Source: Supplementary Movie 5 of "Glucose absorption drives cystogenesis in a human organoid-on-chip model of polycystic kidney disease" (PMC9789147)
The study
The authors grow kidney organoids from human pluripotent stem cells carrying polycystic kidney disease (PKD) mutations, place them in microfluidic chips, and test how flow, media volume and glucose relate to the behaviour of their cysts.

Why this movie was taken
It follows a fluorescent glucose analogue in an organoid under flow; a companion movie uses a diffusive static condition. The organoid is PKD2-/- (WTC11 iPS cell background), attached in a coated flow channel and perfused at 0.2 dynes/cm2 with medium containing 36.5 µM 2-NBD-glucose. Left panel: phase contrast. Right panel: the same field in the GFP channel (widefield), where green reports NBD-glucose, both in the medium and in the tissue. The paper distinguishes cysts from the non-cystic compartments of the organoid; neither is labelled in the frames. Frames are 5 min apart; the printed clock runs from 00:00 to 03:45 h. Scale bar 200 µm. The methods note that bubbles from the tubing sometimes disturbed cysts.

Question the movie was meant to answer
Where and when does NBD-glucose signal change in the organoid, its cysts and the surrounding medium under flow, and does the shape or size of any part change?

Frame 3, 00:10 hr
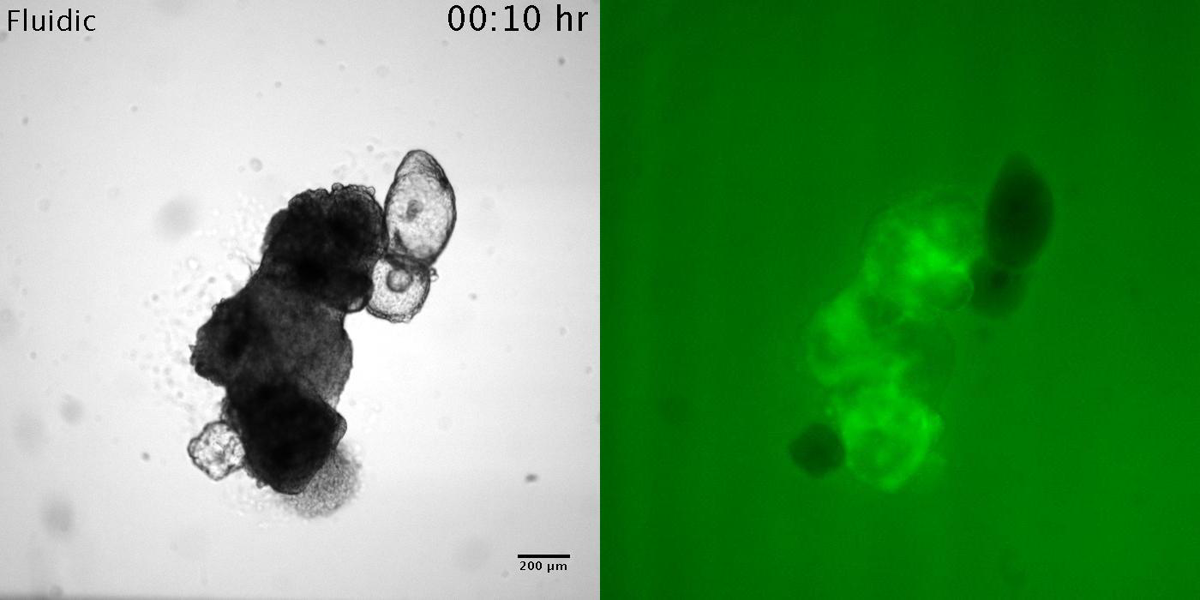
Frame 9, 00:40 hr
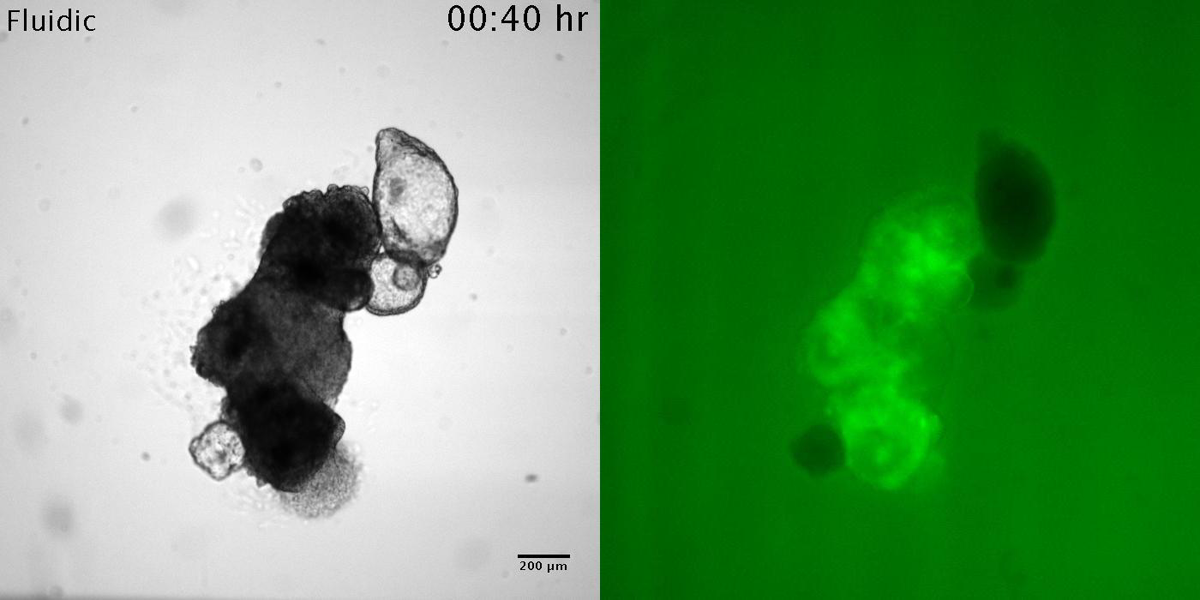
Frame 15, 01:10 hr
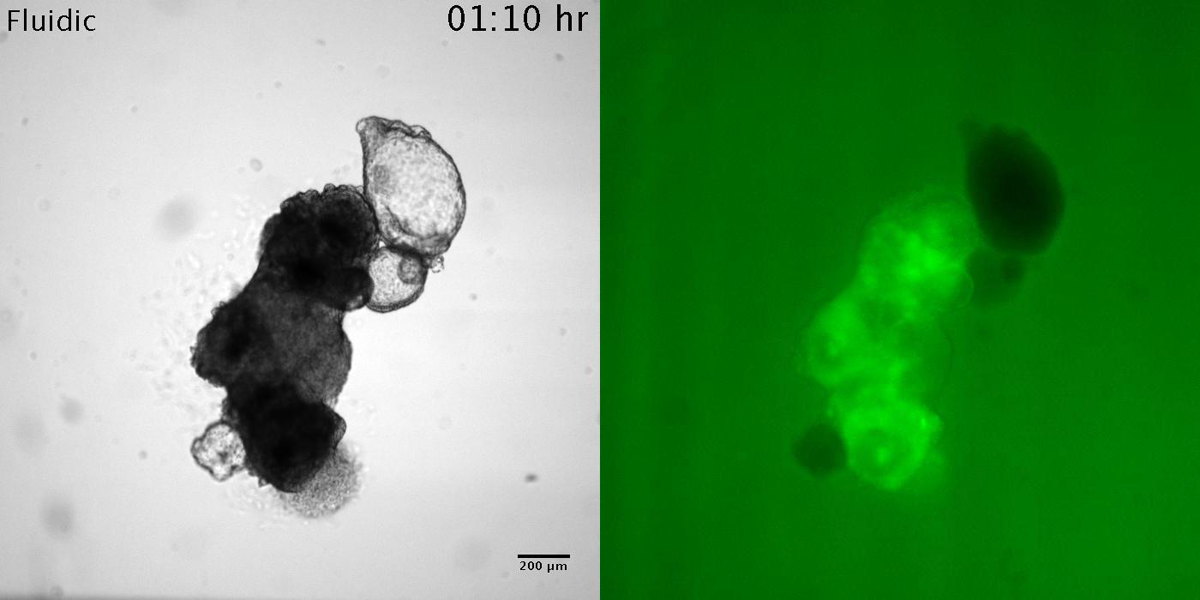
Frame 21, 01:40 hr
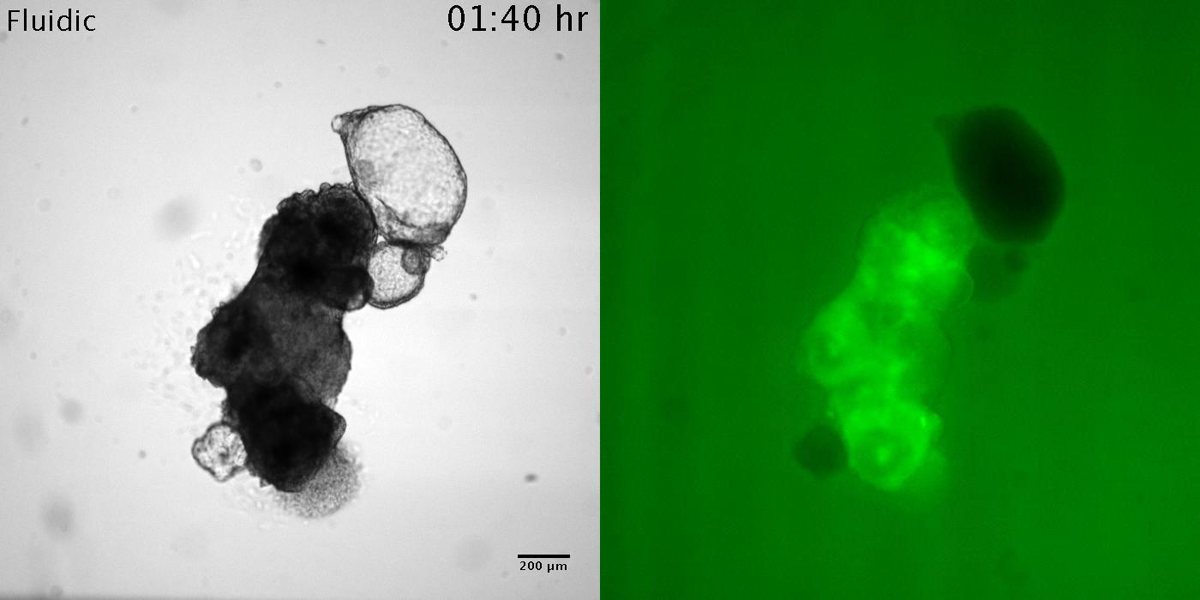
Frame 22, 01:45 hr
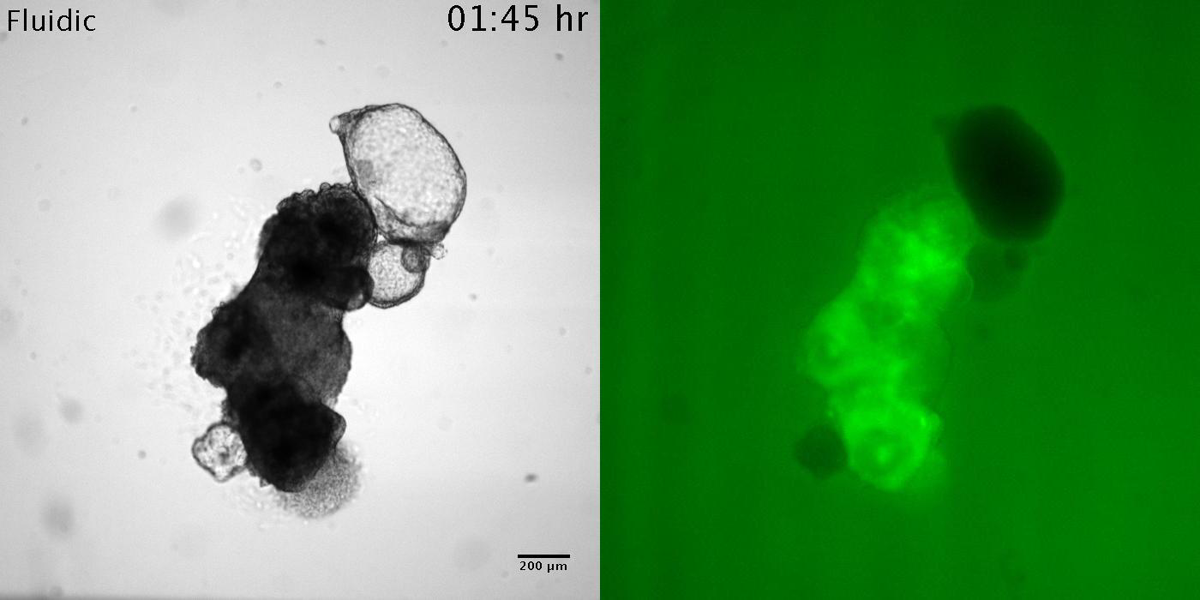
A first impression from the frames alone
Cyst swells and reswells while its lumen stays the darkest compartment. Seen: during both filling periods the tracer shadow widens and darkens, and it lightens only when the sac thins. Inference: the incoming fluid must be poor in NBD-glucose, so it is not bulk medium and water entry outpaces tracer entry. A glucose-driven absorption model would need the cyst to move unlabelled glucose or salt while handling the analogue poorly, or to metabolise or retain it in a wall too thin to show. This separates fluid entry from visible tracer entry.

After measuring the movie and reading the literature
Kidney cyst fills with tracer-poor fluid
In one kidney-organoid cyst under flow, which nearly tripled in volume, collapsed and refilled, the fluid that entered carried little of the fluorescent sugar present around it.

Not tested, and first to say: no optical sections, inert co-tracer, fluid chemistry or transport block exist for this cyst, and the volume-corrected measurement was made in one cyst of one movie. What drives the swelling is therefore open.

The large cyst in Movie 5 swells, collapses within one 5-min step, refills, collapses again and starts a third fill. Its shadow in the NBD-glucose channel darkens with each fill and lightens with each collapse, as the first reader saw. Darkening alone says little: the channel is 0.4 mm deep, the cyst grows from about 260 to 390 µm wide, and it pushes bright medium out of the light path (r = 0.84).

Missing light per cyst volume reports one minus the lumen/medium ratio. Entry of ordinary medium predicts a fall to 0.35, 0.53 and 0.80 in the three fills; measured 0.87, 0.93 and about 1.0. It does not change across either collapse, as if lumen fluid escaped. Inflow at 0-0.2 of medium tracer fits, perhaps 0.3; 0.5 fits only if the effective depth is half the channel. So in 3 of 3 fills of this one cyst the inflow was tracer-poor, within widefield limits.

Several measurements limit this. The cyst lightens slowly even at constant volume. The absolute scale is off by about 8 points early on. Two smaller neighbours lighten from 0.68 to 0.90 and 0.61 to 0.85, and the non-swelling cyst of Movie 6 fills. In Movie 7, cysts 2 and 3 swell and stay darker than medium by eye, but cyst 1 fills early (0.16 to 0.92). Slow tracer entry plus dilution fits most of this; it was not tested outside the one cyst.

That glucose cannot drive swelling does not follow. The tracer is 36.5 µM beside about 11 mM glucose, sits in the wall, and its fidelity varies between cell types. The authors' inhibitors reduce growth in static culture. A passive osmotic step would look the same here: refilling at a similar rate speaks against it, the slower third fill does not.

The paper plots the cycles (Fig. 2g) and shows dark lumens (Fig. 3b,c; Suppl. Figs 2c, 3a), but describes absorption and never corrects for volume. Kidney epithelial fluid pumping is known (PMC9050750). What is left as new is narrow: the volume-corrected, tracer-poor inflow of one cyst. Confocal volumes with a dextran co-tracer and cyst-fluid glucose and sodium would decide.

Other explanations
1. Optical displacement (thicker sac looks darker): true for the darkening itself (r = 0.84), but medium-strength inflow would not enlarge the deficit with volume. As the whole explanation 0.1.
2. Bulk medium entry through a tear or junctions during filling: contradicted in 3 of 3 fills. 0.03. Outward leak at the collapses is compatible.
3. Passive osmotic swelling on medium exchange: also gives tracer-poor inflow; NOT excluded. Against: filling per area is similar before and after collapse 1 (0.83, 0.71; then 0.73, 0.76 µm/min); but the third fill is slower (0.56), which is compatible with a fading gradient. 0.25 as a substantial contributor.
4. Fluid from inside the organoid or from the adjoining small cyst, tracer stripped by tissue: untested. 0.15.
5. Tracer entered but was metabolised, quenched or bleached: against, neighbouring cysts, Movie 6 and the Movie 7 washout keep lumen-region signal; not tested in this cyst. 0.05.
6. Flattened cyst or wrong effective depth: raises the allowed inflow fraction to about 0.5. 0.1.
The rivals overlap and do not sum to one.

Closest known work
Nearest: PMC9789147 (source, opened): same cysts, swelling cycles and dark lumens; reads them as absorption. Left as new: only the volume-corrected result that inflow into one cyst is tracer-poor.
PMC9050750 (passages opened): kidney epithelia in a chip pump fluid by active solute transport, respond to hypo-osmotic apical medium, and ADPKD cells pump basal to apical. Same principle of solute-coupled water movement; no organoid cyst and no glucose tracer in the passages read.
PMC6328422 (passages opened): 2-NBDG uptake by HK-2 kidney cells presented as SGLT2-mediated; uptake into cells, not into a lumen.
PMC7116014 (passages opened): in T cells 2-NBDG labelling is not blocked by competitors or transporter inhibitors; it also cites phlorizin-sensitive uptake in kidney cells, which goes against dismissing the tracer here.
PMC4197780 (abstract only): swell-burst cycles in lipid vesicles; physical analogue.
No paper found in checks measuring NBD-glucose dilution in swelling PKD cysts; titles and abstracts of open papers only.

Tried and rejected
First segmentation merged the small cyst with the large one and clipped the top; its D/V for frames 2-22 is discarded. The 0.7 contour misses the rim of thin sacs and inflates early D/V (12.7 at frame 2); its fill-1 ratio (0.82) is nevertheless reported. The fit with free depth cannot separate inflow fraction from depth, so depth was bounded by the channel. Movie 7 in/out ratios after washout are meaningless (black medium); only remaining lumen-region glow is used. Movie 7 fixed-disk values are not volume-corrected. Movie 6 side medium falls over time and cyst glow may include wall signal, so its ratio above 1 is not a lumen concentration. Movies 1-4 and 9 were not opened.

